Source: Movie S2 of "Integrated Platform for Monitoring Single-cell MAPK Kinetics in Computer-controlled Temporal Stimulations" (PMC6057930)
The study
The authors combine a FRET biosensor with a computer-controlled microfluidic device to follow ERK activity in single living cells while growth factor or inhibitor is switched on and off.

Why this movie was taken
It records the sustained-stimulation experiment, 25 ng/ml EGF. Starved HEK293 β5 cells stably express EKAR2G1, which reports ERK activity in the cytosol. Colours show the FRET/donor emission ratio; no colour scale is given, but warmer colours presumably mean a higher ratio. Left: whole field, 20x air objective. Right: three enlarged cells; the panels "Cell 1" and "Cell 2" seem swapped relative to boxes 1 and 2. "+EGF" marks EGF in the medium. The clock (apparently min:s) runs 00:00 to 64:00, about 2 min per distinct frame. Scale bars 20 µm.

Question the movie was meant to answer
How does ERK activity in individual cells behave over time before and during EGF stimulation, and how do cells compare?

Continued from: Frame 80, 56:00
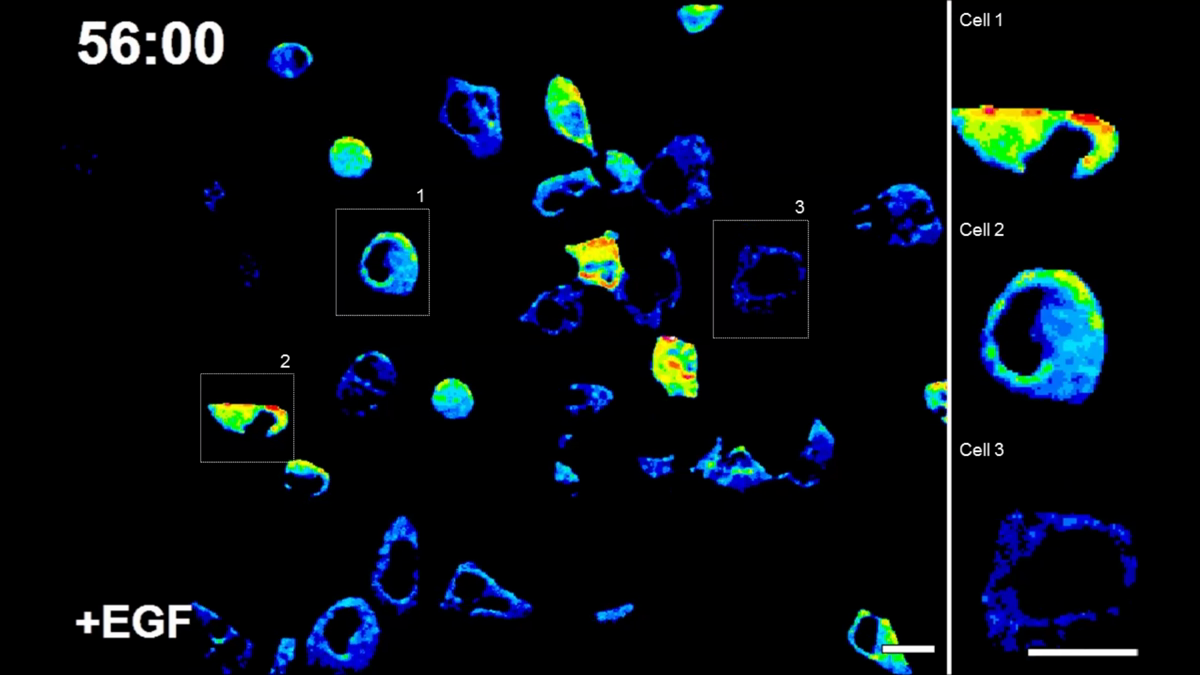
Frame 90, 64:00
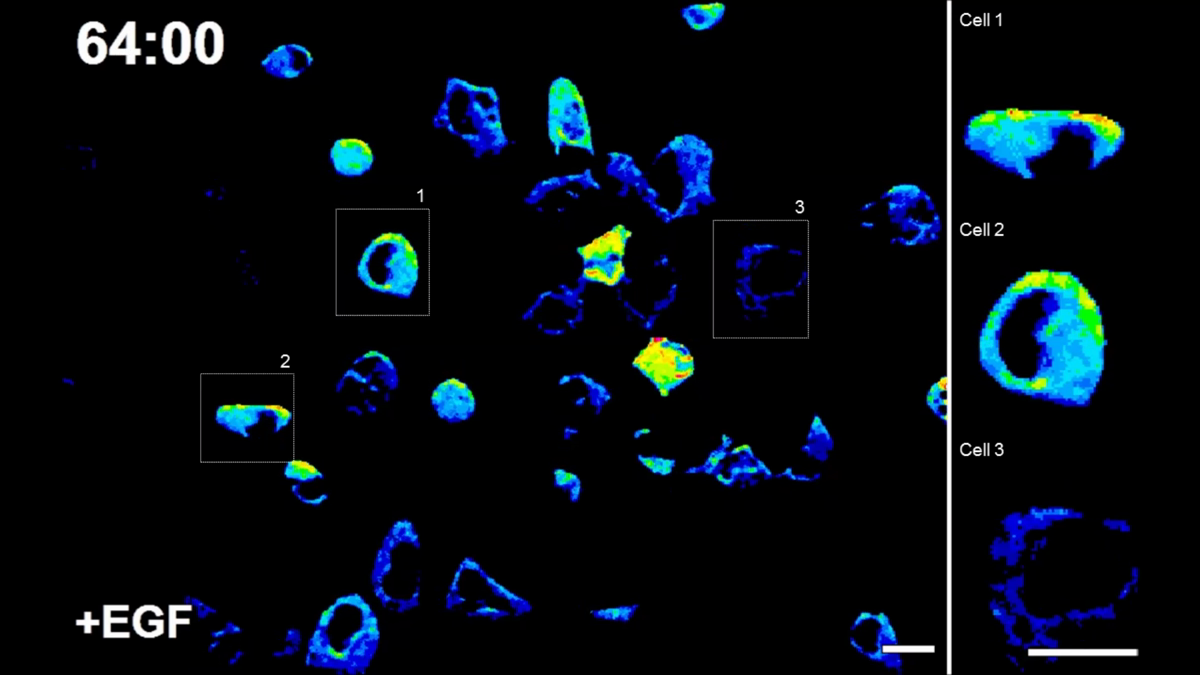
ERK pulses are now ending in most cells that had them, and 44 minutes after the shared start most of the population is back near its own resting ratio. Boxed cell 2 stays near its peak until 58:00, falls steeply at 60:00, and eases down to its pre-EGF level by 64:00; it remains flattened as its ratio falls, so shape alone does not explain the pulse. The lower-right cell also returns to rest, and three upper-cluster cells fall, the top one turning up slightly at the end. Their right-hand neighbour rises modestly, which argues against a shared focus shift and against strict synchrony in that cluster.

The two bright central cells are the main exceptions: the upper one peaks at about 58:00 and the lower one at 60:00, and both end lower but still above rest. Boxed cell 1 edges up yet stays below its pre-EGF ratio, and cell 3 stays at its floor. The same EGF thus leaves some cells fully adapted and others pulsing on a raised level, probably through differing feedback and phosphatase strength, although sensor offset still limits comparison of absolute levels.

The cell level with box 2 stays rounded and sensor-filled without dividing, leaving mitosis unresolved.

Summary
In these HEK293 cells, EGF receptors drive Ras, Raf, MEK and ERK. EKAR2G1 reports the balance between ERK and the phosphatases that reverse its action. From 00:00 to 18:00, without EGF, the starved cells held mostly steady but unequal ratios: boxed cells 1 and 2 high, cell 3 low. One cell, just below box 2, made a small pulse peaking at 08:00. At 20:00, the first frame marked +EGF, the ratio jumped in nearly every cell within one two-minute interval; at least one cell lagged until 22:00. From 24:00 most cells adapted at different rates, and by 32:00 boxed cells 1 and 3 were back at or close to their own resting levels. Feedback from ERK to Raf and, through RSK2, to SOS, plus receptor internalisation, known from other work [PMC9189677], probably explain this decline. From about 36:00 roughly half the cells pulsed again, several cresting together at 40:00–44:00: the central high cell peaked around 40:00–42:00 and again near 58:00, and cell 2 from about 52:00 to 62:00. By 64:00 most cells were near rest, while the two bright central cells stayed raised.

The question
The movie answers this partly. It clearly shows mostly steady resting ratios (00:00–18:00), a near-synchronous ERK rise with EGF (18:00 to 20:00) and cell-specific courses afterwards: cells 1 and 3 lose nearly all their gain by 32:00 and then stay below rest, while cell 2 declines slowly, pulses again (52:00–62:00) and reaches rest only at 64:00. Sustained EGF therefore does not produce uniformly sustained ERK activity; a mix of transient, oscillatory and sustained cells was also found in PC-12 cells [PMC4670727]. Absolute levels cannot be compared, because there is no ratio scale and sensor offset may differ between cells. Two-minute sampling cannot order the first responses finely, and 44 minutes is too short to establish regular oscillation; second peaks followed the first by about 12–22 minutes. The companion movie, in which EGF is marked only from 20:00 to 26:00, shows almost no such late pulses. This suggests that they need continuing EGF, though it is one different field.

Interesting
Boxed cells 1 and 3 end below their own resting ratios, reaching this by about 36:00 and then staying flat. Lasting feedback or newly made phosphatases may push ERK output under baseline. Confidence is moderate: the flat plateau and a similar drop after brief EGF in the companion movie argue against steady bleaching, but thinning could contribute. A phosphorylation-dead sensor and transcription or DUSP inhibitors would test it.

Several higher-ratio cells become compact and lose their dark nuclear area: the cell above box 1 by 48:00, the one level with box 2 by 54:00, and the brightest central cell. Mitotic rounding, loosening attachment or sensor entering the nucleus could explain it. In the companion movie one rounded cell hardly responds to EGF and others stay round for about half an hour or more without dividing. This makes loosening or damage at least as likely as mitosis, and the ratio of rounded cells a poor guide to ERK. The change is fairly clear, its cause is not. Confocal stacks with DNA and membrane markers would decide.

The central high cell pulses while its low neighbour stays near its floor, yet three touching or adjacent cells of the upper cluster rise and fall together. Pulses may arise within cells and share timing from the common EGF start, or spread through shed ligand in some groups only. Confidence is low, as distant cells also crest at 40:00–44:00. Metalloprotease inhibition and cross-correlation of neighbouring traces over many fields would test it.

